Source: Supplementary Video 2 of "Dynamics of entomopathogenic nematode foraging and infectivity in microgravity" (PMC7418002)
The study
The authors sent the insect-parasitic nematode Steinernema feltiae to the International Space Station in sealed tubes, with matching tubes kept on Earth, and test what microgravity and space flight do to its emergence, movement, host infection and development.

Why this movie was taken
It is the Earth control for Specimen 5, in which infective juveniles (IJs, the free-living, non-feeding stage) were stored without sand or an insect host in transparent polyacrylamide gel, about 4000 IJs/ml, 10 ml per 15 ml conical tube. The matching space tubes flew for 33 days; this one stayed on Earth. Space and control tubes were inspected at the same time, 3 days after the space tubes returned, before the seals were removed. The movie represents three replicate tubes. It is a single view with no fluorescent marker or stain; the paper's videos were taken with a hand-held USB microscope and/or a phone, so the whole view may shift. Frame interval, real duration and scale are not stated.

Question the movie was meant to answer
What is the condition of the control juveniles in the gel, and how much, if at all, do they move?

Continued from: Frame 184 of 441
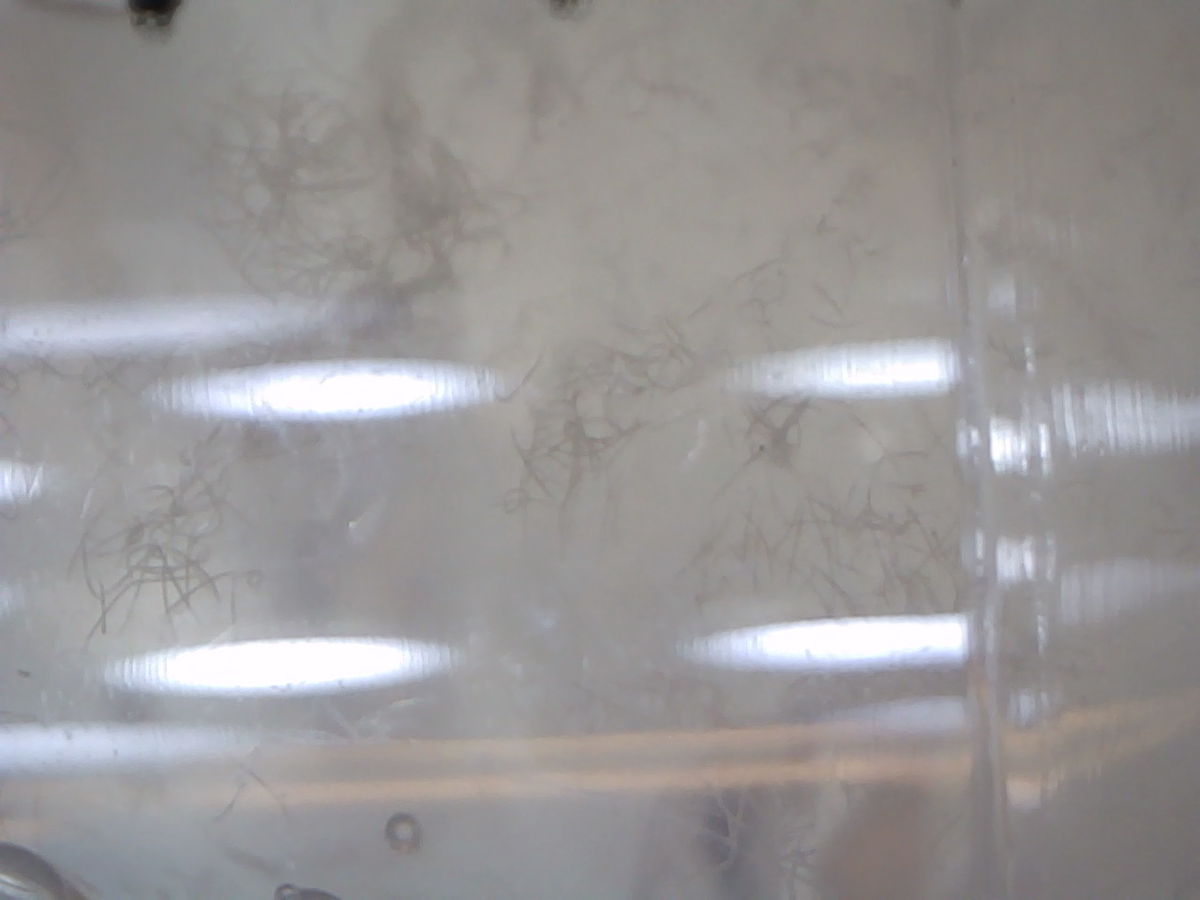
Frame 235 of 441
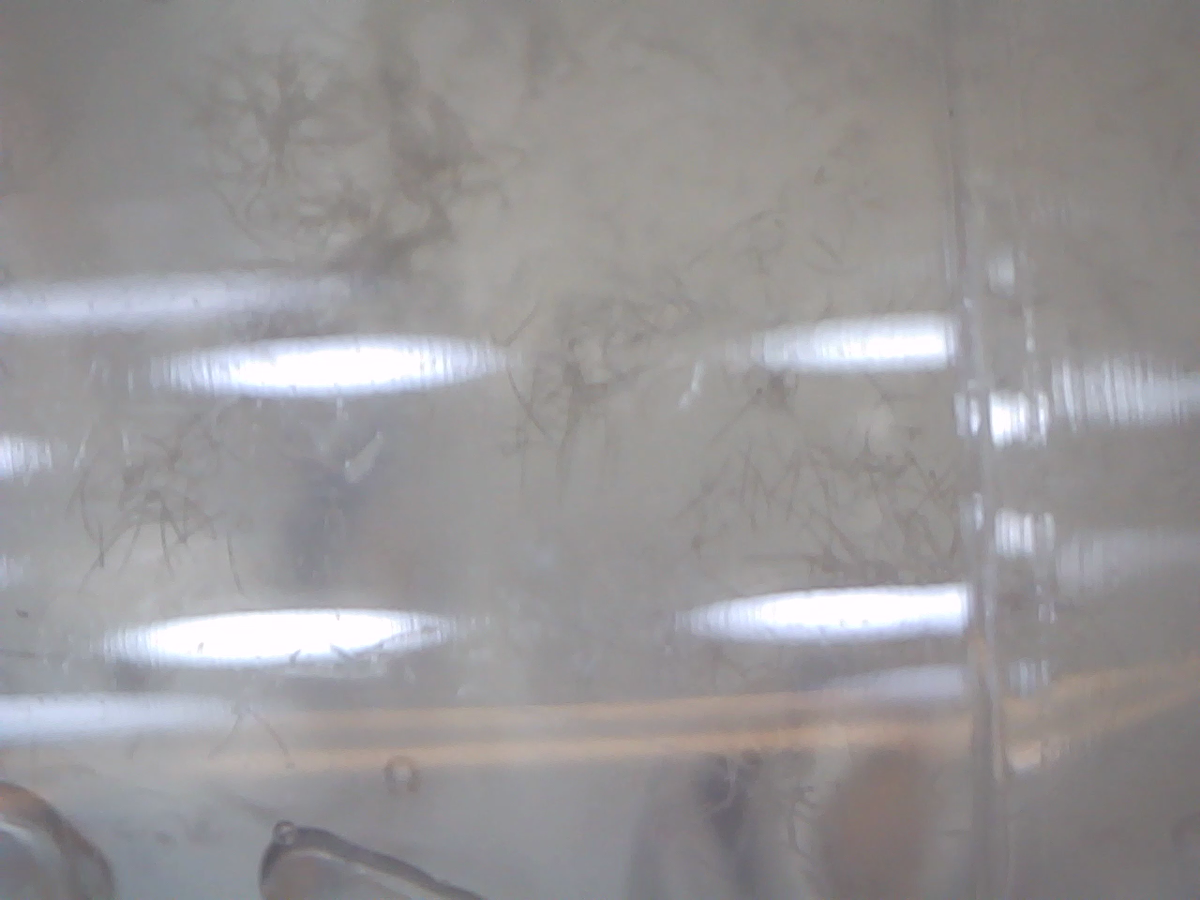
The back-and-forth tilt now tests movement, and it separates a still majority from a few changing worms. The worms and gel voids ride one way, pause, and return quickly past their starting point. When the same viewing angle comes back, the worms beside the wall ridge and the long, splayed worms farthest from it have nearly the same bends and crossings, as expected of animals held by gel. The small loop at the edge of the central tangle and some threads in the upper tangle do not regain their former shapes, and they differ more over longer gaps than short ones. This is probably slow bending, as angle alone should have reversed.

The ring beside the far tangle keeps its form and spacing through the tilt, so it shows no active coiling; it could be a held coil or a gel flaw. By the end it and many worms fade, while a small ring-shaped void also blurs, so focus and viewing angle, not dispersal, explain the loss. Unchanged posture fits quiescence or restraint, but low oxygen and death would look the same. The few that change shape are probably alive.

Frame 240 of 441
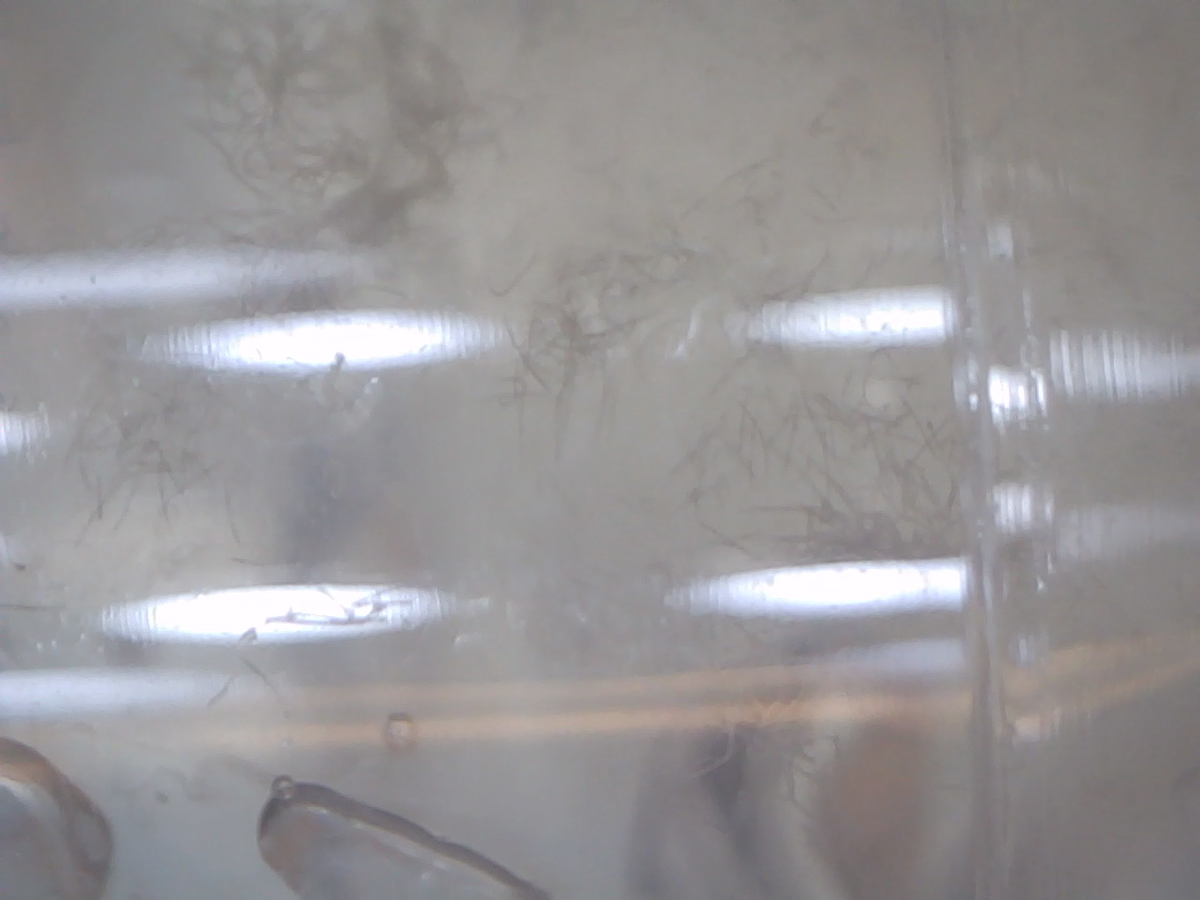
The juveniles show no body wave, crawl or head swing over these five frames; the gel carries them steadily in one direction as the tube or camera keeps turning. The worms in the far tangle, those beside the wall ridge and the ring-shaped void shift by nearly the same amount, while the reflections move only about half as far. The splayed worms of the far tangle keep their spread and crossings even as they grow fainter.

The apparent activity is in the lower reflection, where dark, crossed threads seem to gather and rearrange. They were already at its edge and become silhouettes as the gel carries them into the glare, so this is probably exposure of a few juveniles lying near the tube wall, or of wall marks, rather than crawling. The bent thread just beyond it rides along with its bend largely unchanged. Five frames are too brief to catch the slow bending suspected in a few worms, so this stretch says only that none is thrashing.

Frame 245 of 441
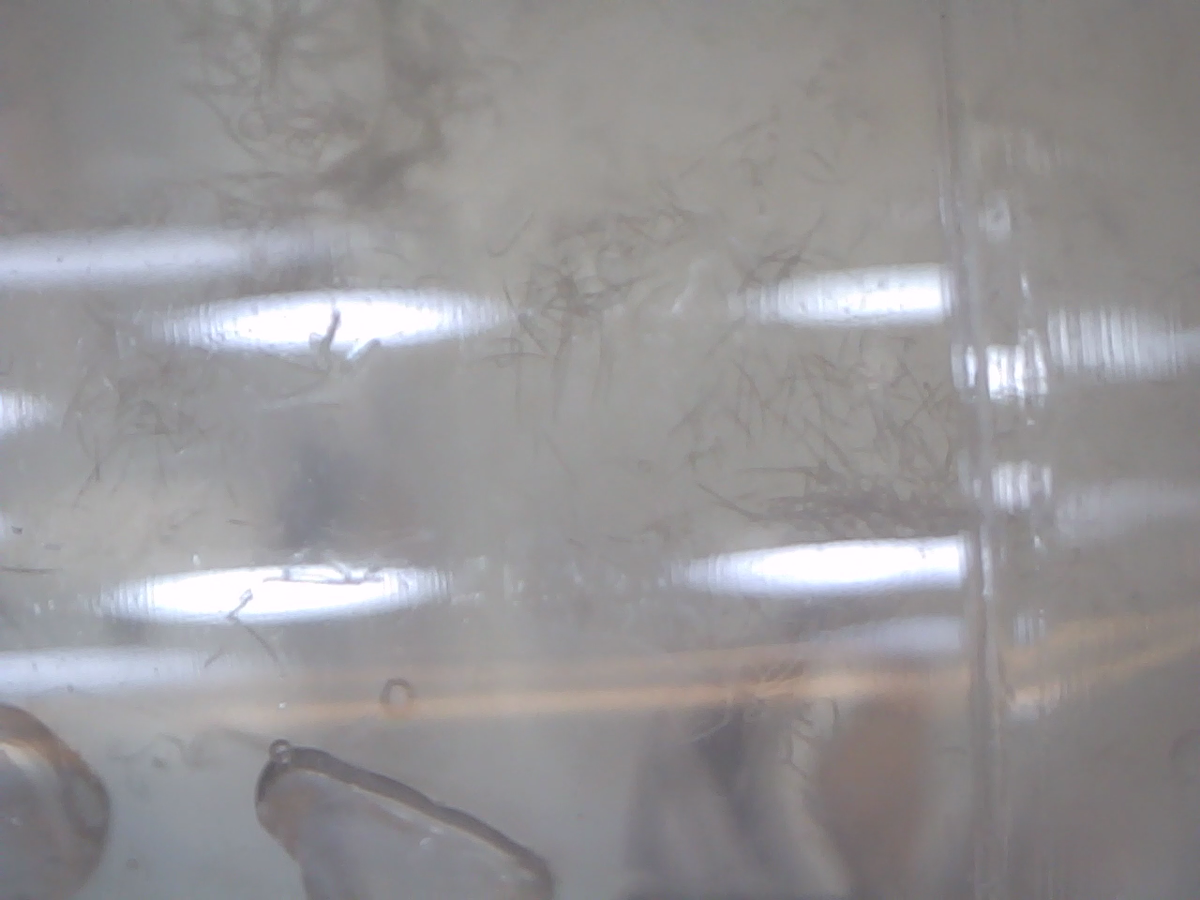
The juveniles show no body wave, crawl or head swing over these five frames, and the gel continues to carry them steadily the same way as the tube or camera turns. The far tangle, the worms beside the wall ridge and the gel voids move nearly together, farther than the reflections, and the tangles keep their main crossings.

The dark, crossed threads in the lower reflection now pass across it to its opposite edge in the direction the gel is moving, which supports exposure by glare over crawling. A kinked thread follows them in and seems to lengthen, but only as more of it becomes silhouetted. The stubby outline growing in the upper reflection is exposed in the same way; it looks thicker than most juveniles, so it is more likely a wall mark or gel flaw.

So the apparent growth and rearrangement need no muscle activity. Five frames would miss slow bending, so they do not bear on whether the still worms are alive.

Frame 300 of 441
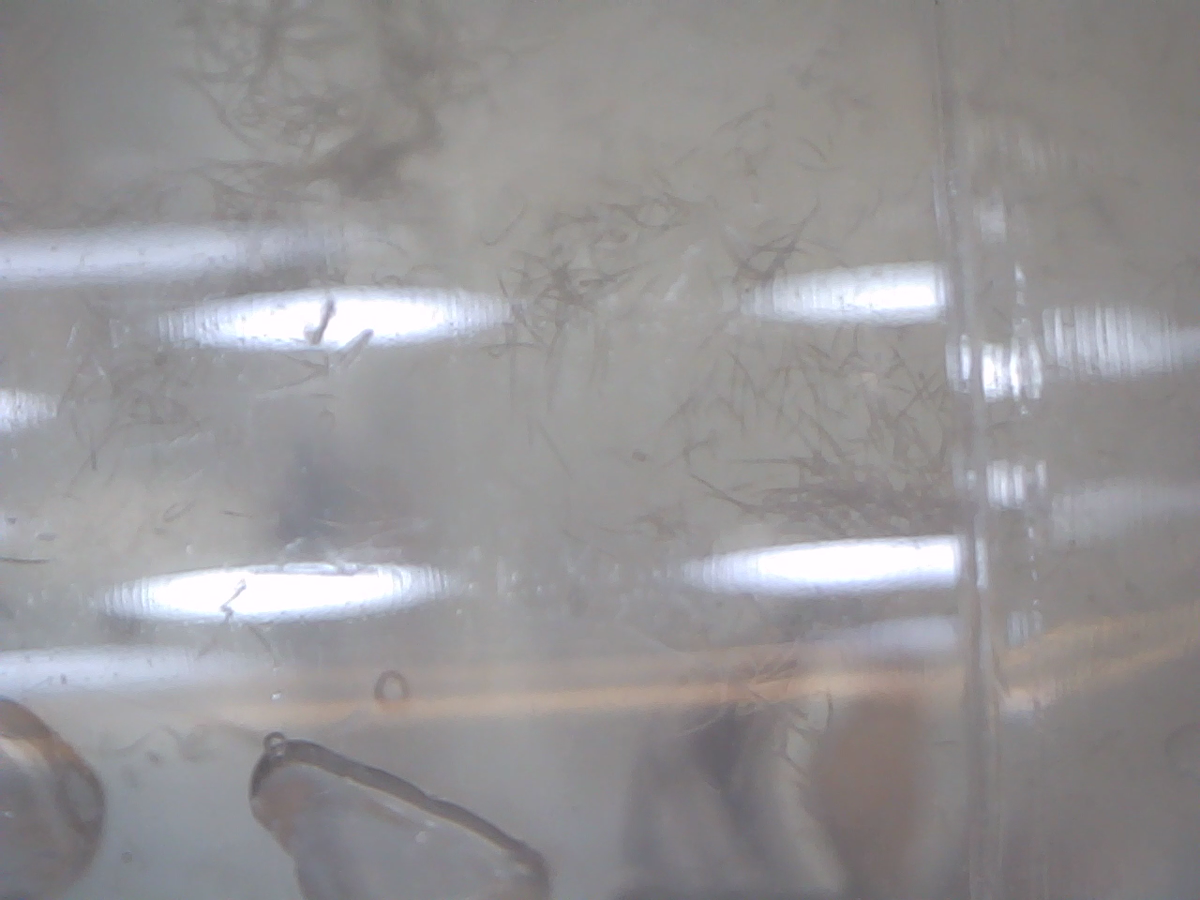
Most juveniles remain still, but in this steadier stretch some worms in the upper tangle change shape. After a short early shift the view stays nearly steady for most of the interval before easing back slightly, so slow bending is easier to notice. The long worms at the edge of the upper tangle hold their outlines, while threads deeper in the same tangle rearrange: a rounded, coil-like outline loosens and the threads beside it shift. Neighbours keeping their shape makes tilt or focus an unlikely sole cause, so slow muscle-driven bending is more probable. No juvenile crawls from its place.

Worms beside the wall ridge keep their crossings, including the long, bent one at the tangle's edge, and the kinked thread in the lower reflection keeps its kink. A thread below the upper reflection gains a visible second arm, partly because the glare edge draws off it, so this is weaker evidence. The crossed threads in the lower reflection turn pale on leaving the glare; their identity is uncertain.

The still worms could be quiescent, restrained, short of oxygen or dead. The bending ones show that the gel does not stop all movement.

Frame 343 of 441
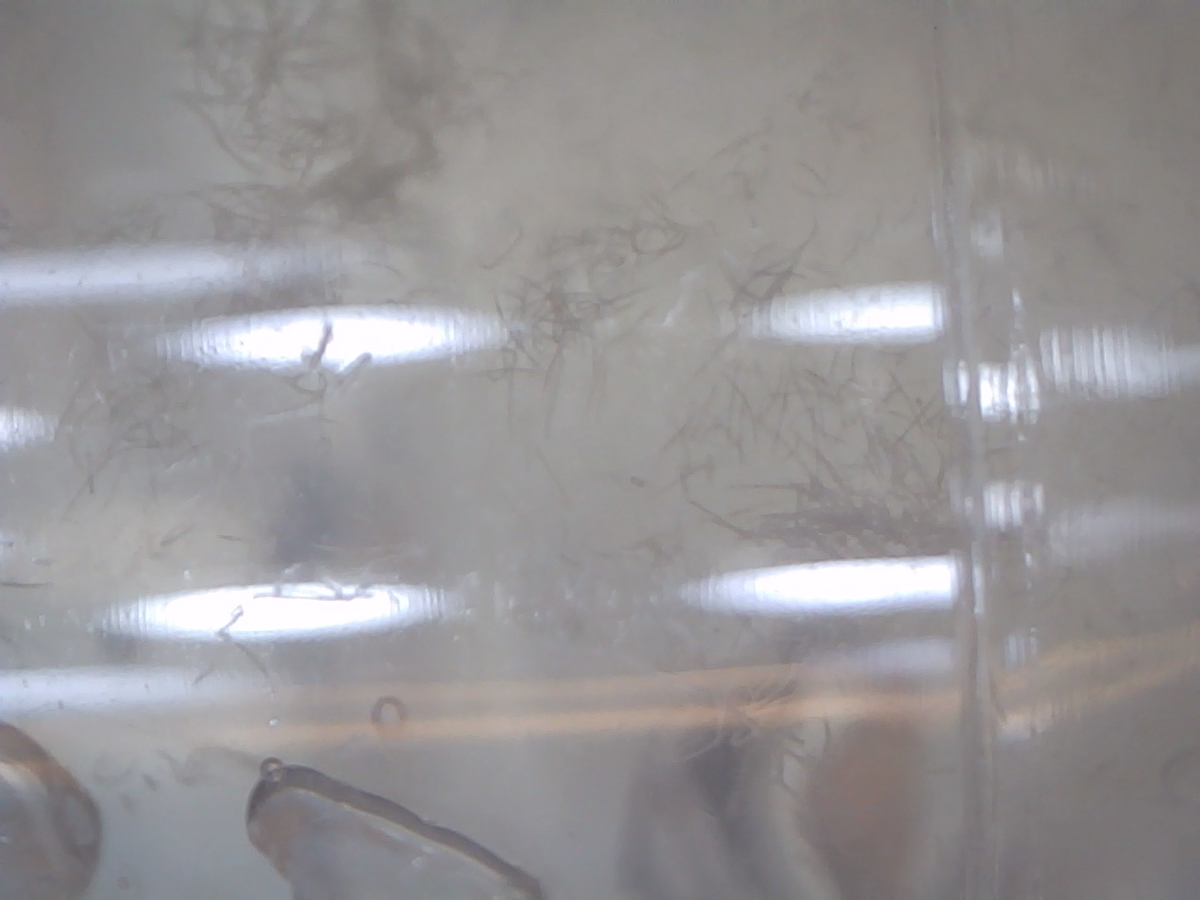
A few juveniles bend slowly while most hold their posture. Tangles, gel voids and reflections move the same way in small steps by nearly equal amounts, so most of the change is a shift of view. A thread just below the upper reflection nevertheless goes from a branched outline to a closed loop although the glare hardly moves relative to it, so exposure cannot explain the change; one juvenile bending, or two crossing, probably does. A thin, finger-like thread also becomes clearer beside the central tangle, perhaps by moving or by coming into focus.

Worms beside the wall ridge keep their bends and crossings, and the hooked juvenile near the far tangle keeps its hook. The crossed threads darken again on re-entering the lower glare. This reversal supports a lighting effect there, not muscle activity. Threads near the lower voids, probably juveniles, look pale over a reflected band, so paleness does not show whether an object is a worm or a wall mark.

Slow activity in a few worms and rest in the others fits conserved lipid during quiescence, though the still ones could also be held by gel, short of oxygen or dead.

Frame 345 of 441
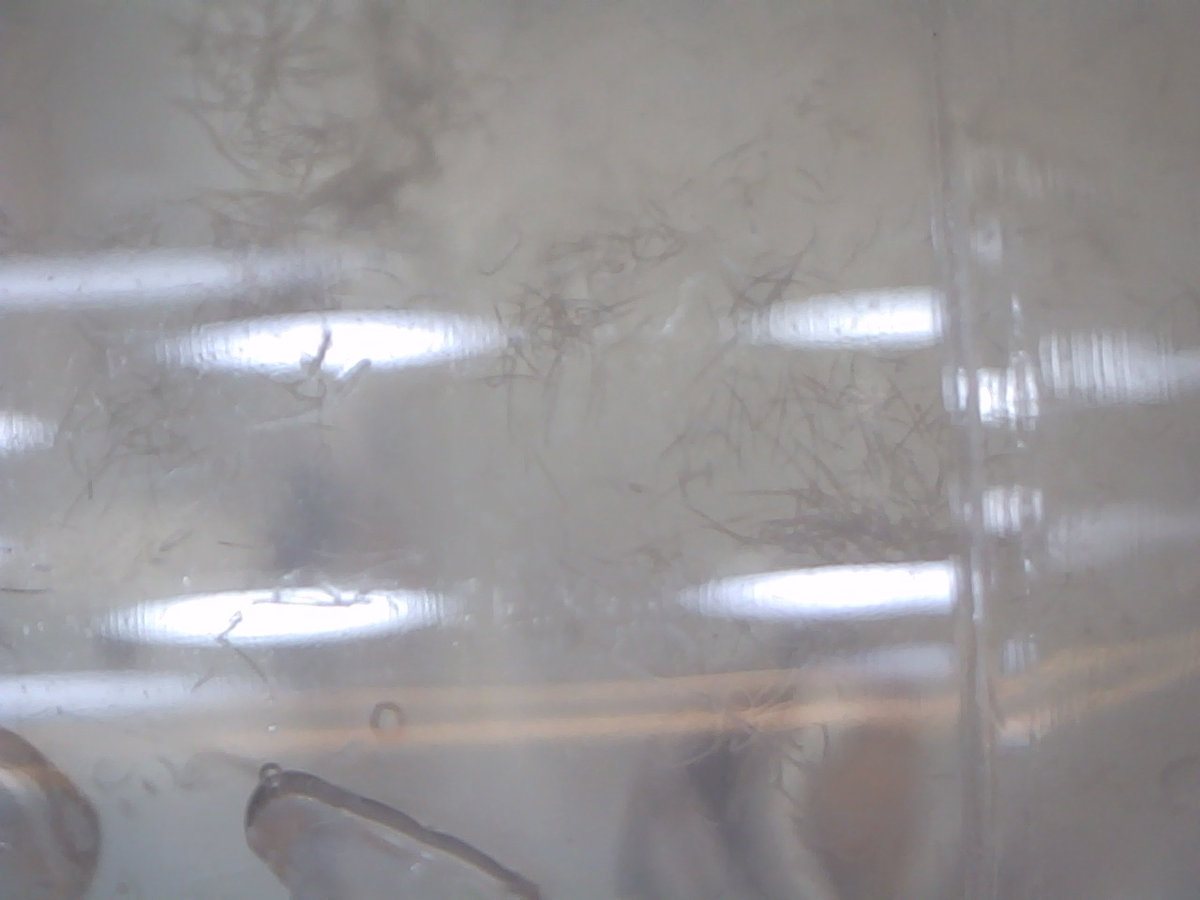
The juveniles show no movement of their own across these two frame steps. Those beside the wall ridge keep their bends and crossings, and the upper tangle keeps its outline. Worms, gel voids and reflections all slip the same way by a very small amount, so this is a slight shift of the view rather than crawling or sinking.

The hooked juvenile near the far tangle looks more sharply outlined, with its bend easier to see. Many neighbouring worms become crisper at the same time, which points to a change in image sharpness and not to a muscle-driven curl.

The looped thread below the upper reflection keeps its loop. The interval is too short to show bending as slow as that of the preceding stretch, so it mainly rules out obvious rapid thrashing.

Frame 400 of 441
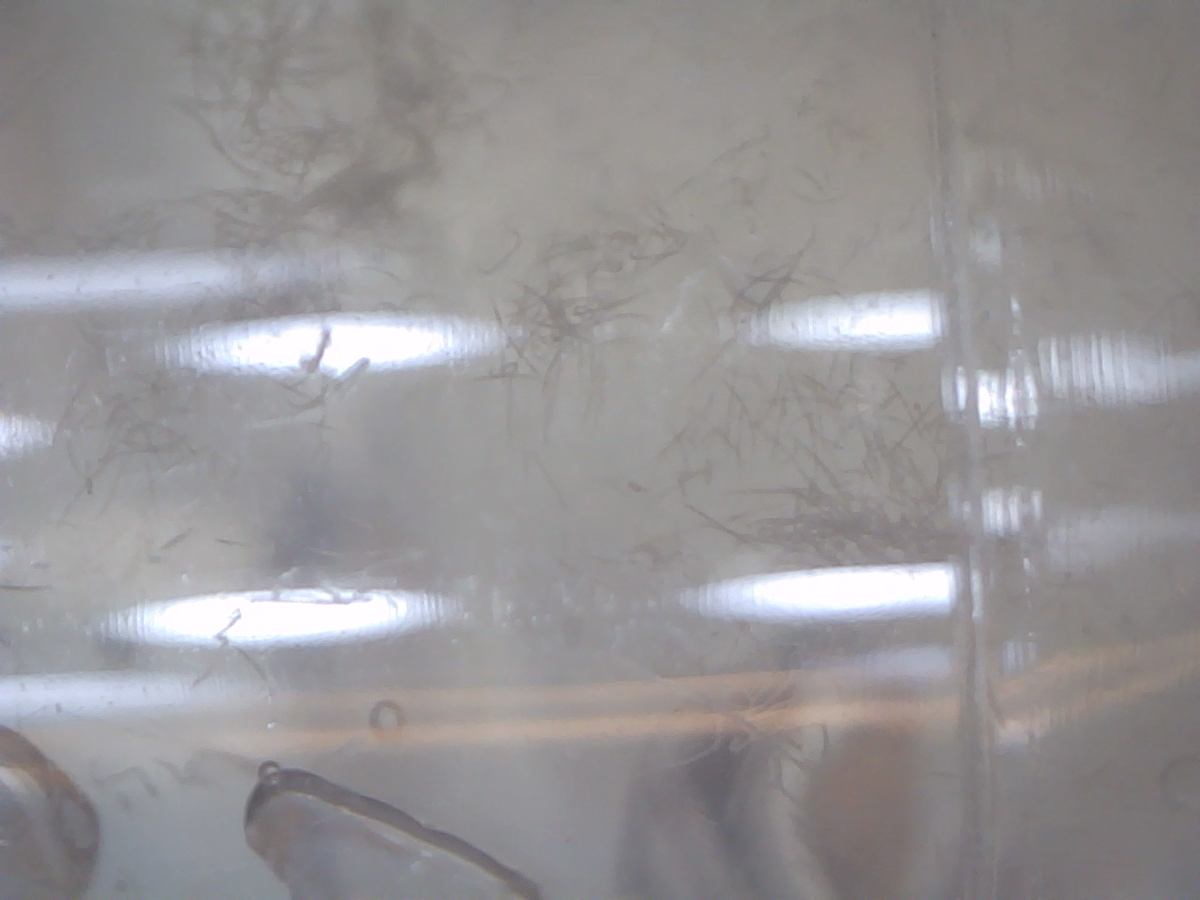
Several juveniles bend slowly while the gel around them stays almost fixed, which is the clearest evidence of living activity so far. A hairpin-shaped thread below the far tangle closes its two arms into a single straight rod. The small loop at the edge of the central tangle shrinks and tips over, and the hook beside it flattens. The loop below the upper reflection opens into separate arms, and threads within the upper tangle shift. Voids and reflections barely move, and the worms alongside hold their shape, so tilt, glare and focus are poor explanations. Each change takes tens of frames; these animals flex or turn in place rather than crawl.

Most others are unchanged: the hooked juvenile beside the far tangle keeps its hook, and the long, bent worm by the wall ridge keeps its bend. The activity is therefore patchy, as expected if some juveniles rouse while others rest, or if many are unable to move. Restraint by the gel cannot be absolute, since in the same gel some bodies bend. In other work *S. feltiae* juveniles migrate through another hydrogel (PMC7468948), though its resistance may differ. For the motionless ones, quiescence, local restraint, low oxygen and death remain possible.

